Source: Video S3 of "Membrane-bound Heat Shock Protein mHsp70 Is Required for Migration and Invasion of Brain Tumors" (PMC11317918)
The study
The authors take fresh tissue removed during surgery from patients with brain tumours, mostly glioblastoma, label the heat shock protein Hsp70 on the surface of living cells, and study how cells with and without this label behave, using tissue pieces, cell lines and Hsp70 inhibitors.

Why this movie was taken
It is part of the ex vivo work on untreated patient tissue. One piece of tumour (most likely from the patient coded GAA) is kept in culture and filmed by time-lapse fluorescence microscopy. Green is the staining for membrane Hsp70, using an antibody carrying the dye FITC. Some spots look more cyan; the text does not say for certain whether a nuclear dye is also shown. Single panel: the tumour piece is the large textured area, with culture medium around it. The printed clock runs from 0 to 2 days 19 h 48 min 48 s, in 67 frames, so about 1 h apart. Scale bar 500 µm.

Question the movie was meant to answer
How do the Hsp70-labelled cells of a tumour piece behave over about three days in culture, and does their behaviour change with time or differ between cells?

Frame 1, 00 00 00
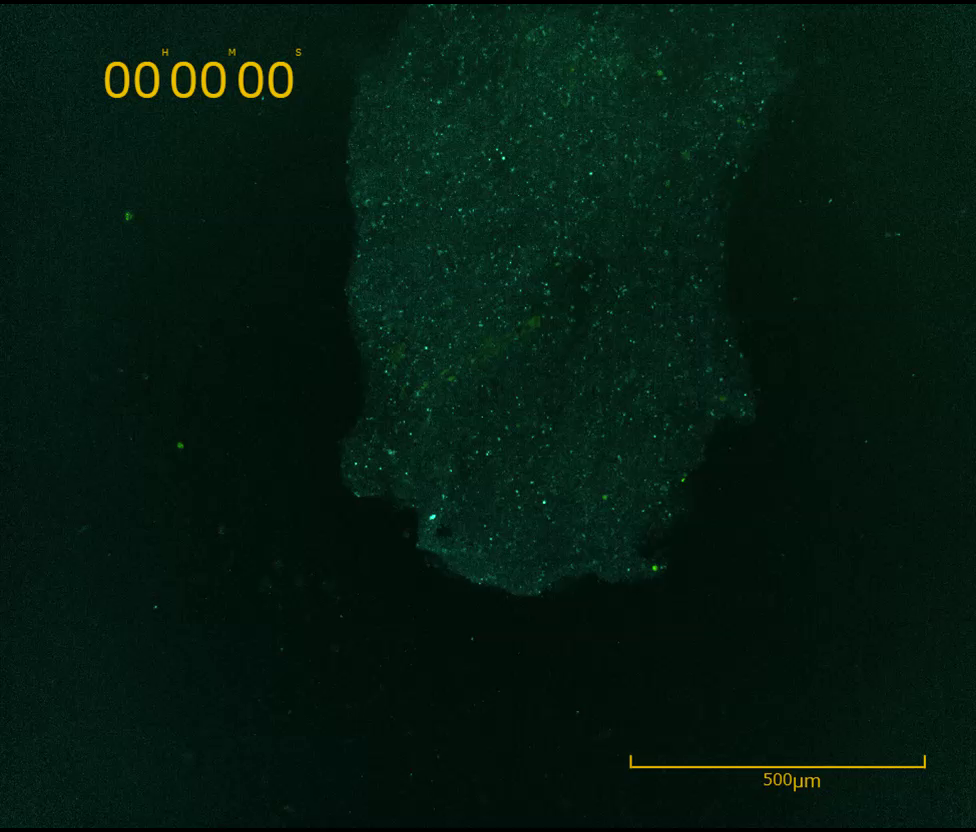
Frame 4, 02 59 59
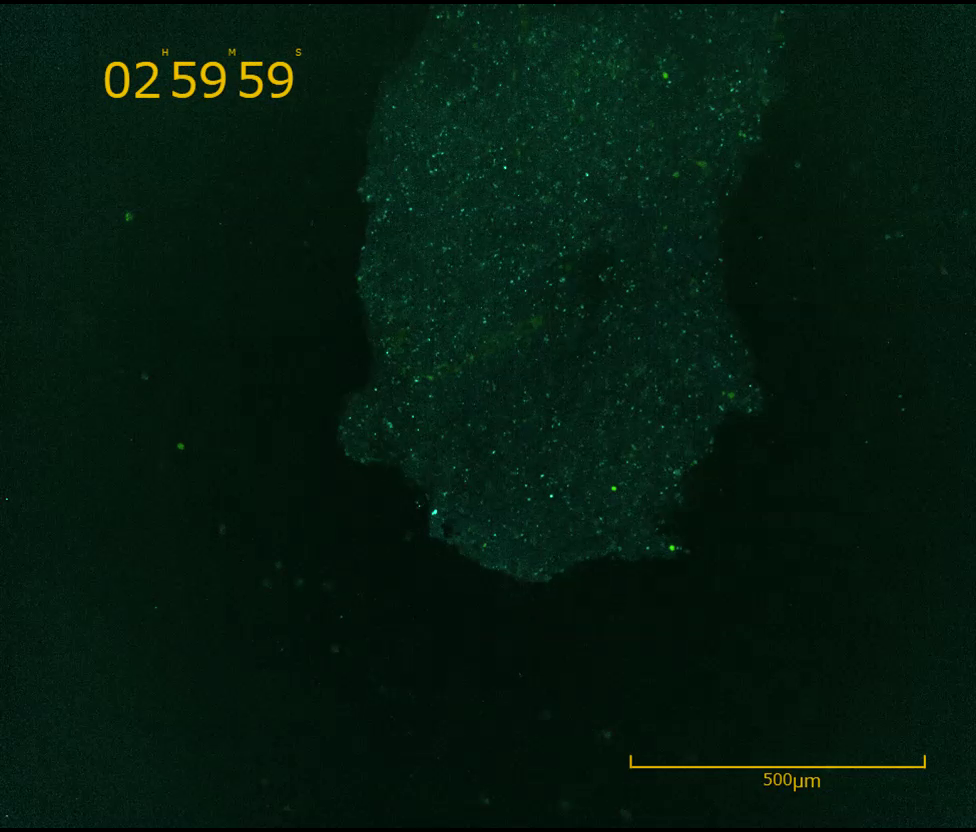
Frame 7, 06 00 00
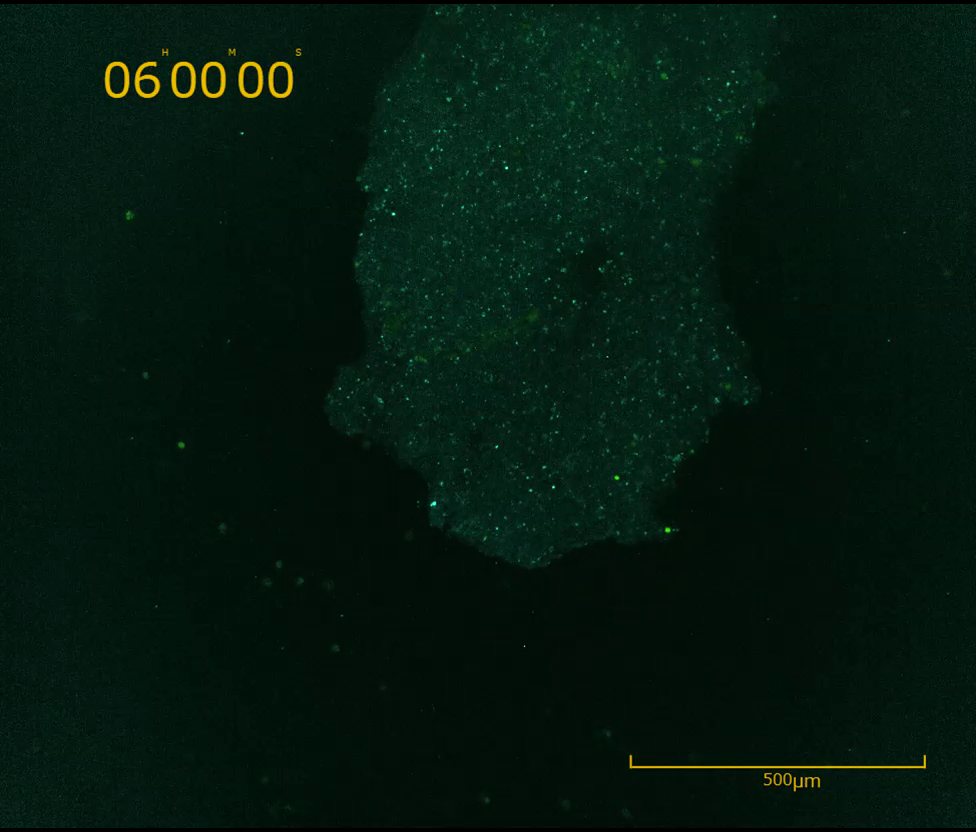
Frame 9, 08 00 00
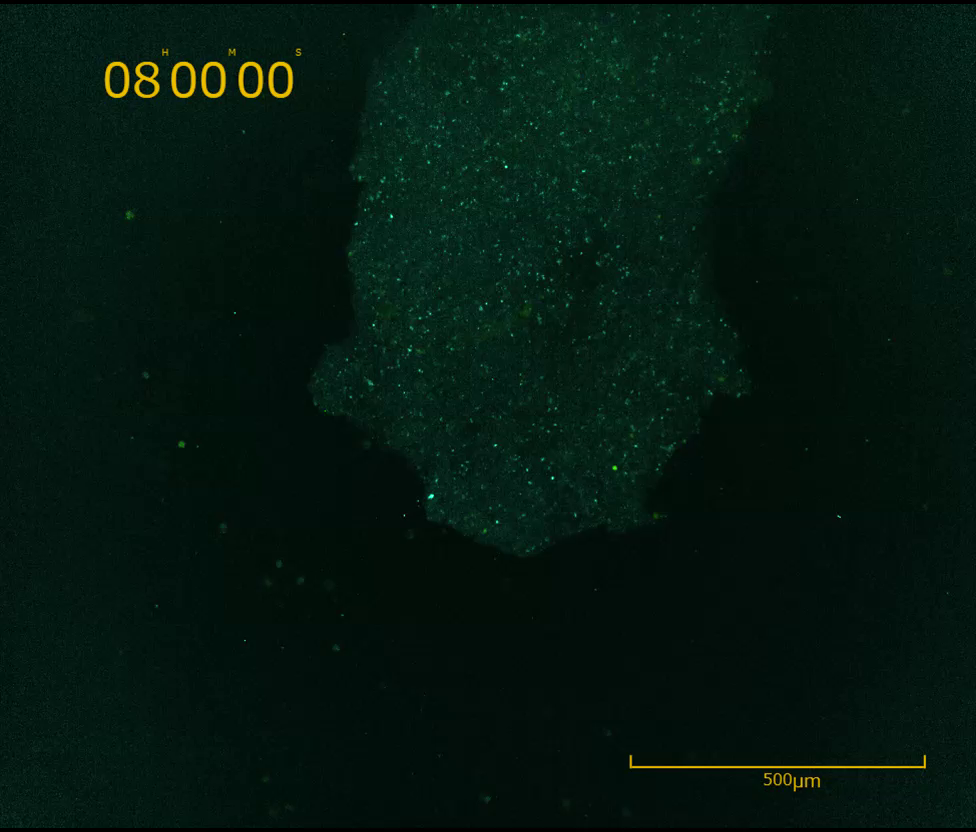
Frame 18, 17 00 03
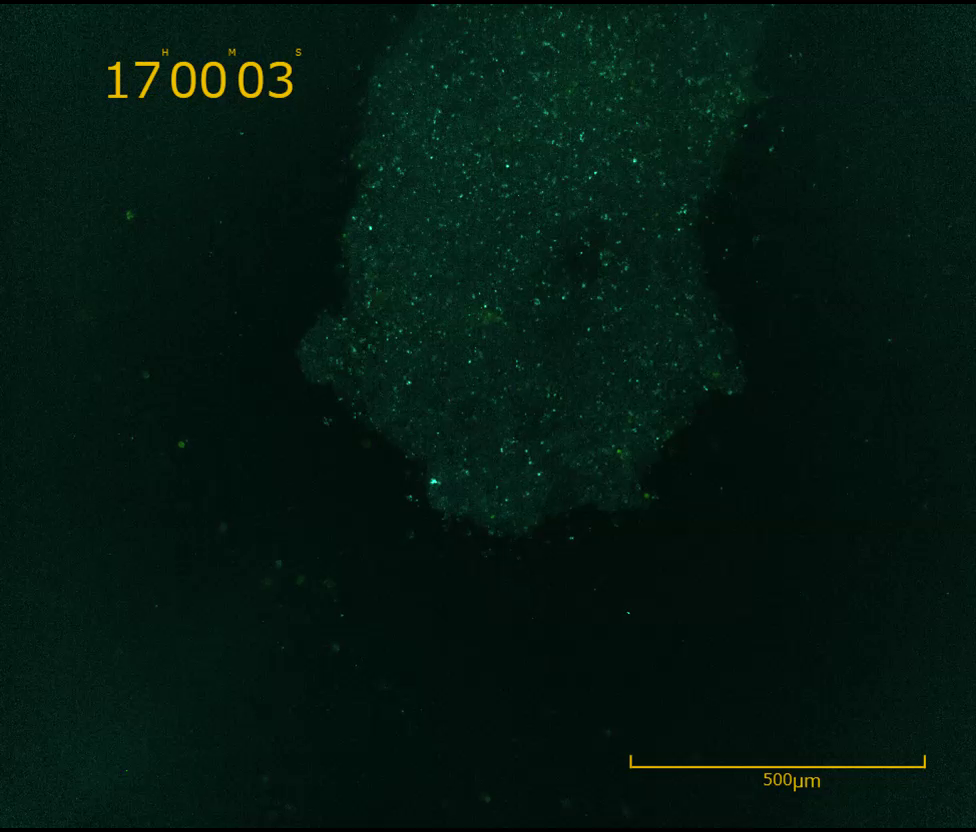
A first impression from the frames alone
A bright margin body leaves only after about two days. Seen: one bright body can be followed from the start. It rides with the retracting tissue, sits on the edge for over a day, separates slowly around frames 46 to 52, crawls out from about frame 53 and looks elongated at frames 65 to 67. Many neighbours left from about 12 to 14 h. Inference: departure time is a property of the individual cell, set by adhesion, matrix loosening or activation. It is also brighter than most emigrants, so high signal in this channel does not by itself prevent motility. The cause is unknown.

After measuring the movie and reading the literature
Brightest edge spot leaves late; cause untested
The brightest spot at the edge of a cultured brain-tumour piece stays put for about two days and then moves out, but because other cells leave throughout and dim material often lies beside the spot, one movie cannot show whether it is a late-leaving cell or something carried by another cell.

What cannot be tested comes first. One body in one movie, filmed hourly without a viability or lineage marker, cannot reveal why it left when it did.

The path is real. A compact body about 9 um wide at the lower left edge of the tumour piece is the brightest spot in 66 of 67 frames. After correcting stage jumps with debris on the dish, it rides inwards with the shrinking tissue, waits at the edge from about frame 24 to 45 at 1.5 um per hour, drifts off at frames 46 to 52, and then moves 126 um net, at up to 41 um per hour.

A departure after two days is not exceptional here. Objects outside the tissue rise from 14-25 in the first day to 62 at frame 46 and 94 at frame 67, without a pause. One late leaver in a continuous stream does not establish a departure time set by the cell.

Is it a cell moving by itself? Dim material with bright granules touches it from frame 10. An arm reaches outward at frames 35 to 48, and the granule-bearing piece then moves away while the body stays. Dim cells touch it at frame 53, before its largest step. Its size varies less than that of 12 other emigrants, which fits a passive body, although clipping helps that result. Signal lies within 8-16 px in 12 of 14 late frames, against 21 of 84 nearby emigrant instances.

Other measurements go against carriage. In frames 54 to 58, its fastest stretch, nothing is connected to it in 5 of 5 frames. Over frames 54 to 67, connected material extends 10 px or more in 6 of 14 frames at the lowest threshold and in 2 or 3 at higher ones, against 11 of 470 instances for other emigrants at the lowest. A pull towards neighbouring material was not established. I therefore rank a motile cell, probably with a dim process, above a carried body, about 65% to 30%.

The elongation at frames 65 to 67 is the body plus adjoining dim material. The core is clipped in all 11 frames checked, so a link between high signal and movement cannot be judged; the body is not a separate colour class from other emigrants.

The source paper already reports emergence after one day, varied movement and late acceleration. Movement of dead cells by astrocytes and of debris by microglia is known. What is left is a description of one body and a modest caution: check viability and contact before reading the brightest spot as a motile Hsp70-high cell.

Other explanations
1. Passive body (dead cell, debris with bound antibody) moved by dimmer cells, about 30%. For: compact form, lowest area variation of 13 objects compared; still when the granule-bearing piece had left (49-52); dim cells touch it at frame 53 just before its largest step (connected reach 19 px); annulus signal in 12 of 14 frames at 54-67 against 21 of 84 nearby emigrant instances and 22% of 463 pooled, with no halo on the opposite side in 8 of 8 frames. Against: no connected partner in frames 54-58, its fastest stretch; connection in only 6 of 14 frames at the lowest threshold, 3 and 2 at higher ones; nearby passing cells contribute to the annulus at 54-56; no significant pull at 24-36 px (p 0.09-0.12; 0.03 at 18 px; later-frame subsets 0.18 and 0.21).
2. Retraction or flow alone, under 5%. Against: margin nearly fixed at 34-50 (440-444) and neighbours and dust do not share the 41 um/h step.
3. Two different bodies, drift or tracking error, under 3%. Against: brightness rank and dust registration. Hourly sampling leaves a small remainder.
4. Display effect: clipping makes brightness a lower bound and the link between signal and motility untestable.

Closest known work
PMC11317918 (source, opened): nearest. Same movie; reports late emergence, varied movement and late acceleration. Left over: the path of this one body and the dim material beside it.
PMC3312890 (opened, passages): astrocyte processes gather and engulf whole dead cells after injury. Same: compact bodies moved by brain cells over hours. Differs: mouse neural culture, the astrocytes do not migrate, identities stained.
PMC6402705 (opened, passages): zebrafish microglia leave the CNS and carry debris. Differs: in vivo, small debris, genetic labels.
PMC6503361 (opened, passages): time-lapse of human glioma stem cell invasion in slices. Differs: xenograft in mouse brain; passages read do not address late departure from a margin or cargo.
PMC2440755 and PMC7490296 (search abstracts only): stop-go migration with a leading process in neurons.

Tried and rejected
My first version favoured carriage. The connected-contact test lowered it: no connection in 5 of 5 frames at 54-58. 'Attached partner in 12 of 14 frames' is withdrawn; those frames only show signal nearby. Direction-of-pull test: contaminated by tissue and neighbours, inconclusive. First outside count: wrong tissue mask, replaced in a check. Left-quadrant halo control at 44-54 contained real neighbours, not used. Linked control tracks (10) are slow and isolated, two with annulus fractions of 0.43 and 0.50, so pooled and nearby instances are the main control; these instances repeat the same cells and are not independent. The connectivity control compares a bright body with dimmer cells at fixed thresholds, which may favour long reach for the body. Margin readings for frames 52-54 in a check failed. Other bright spots outside gave no clear second case. S1 and S4 have no comparable margin. Eight literature searches found no matching report.

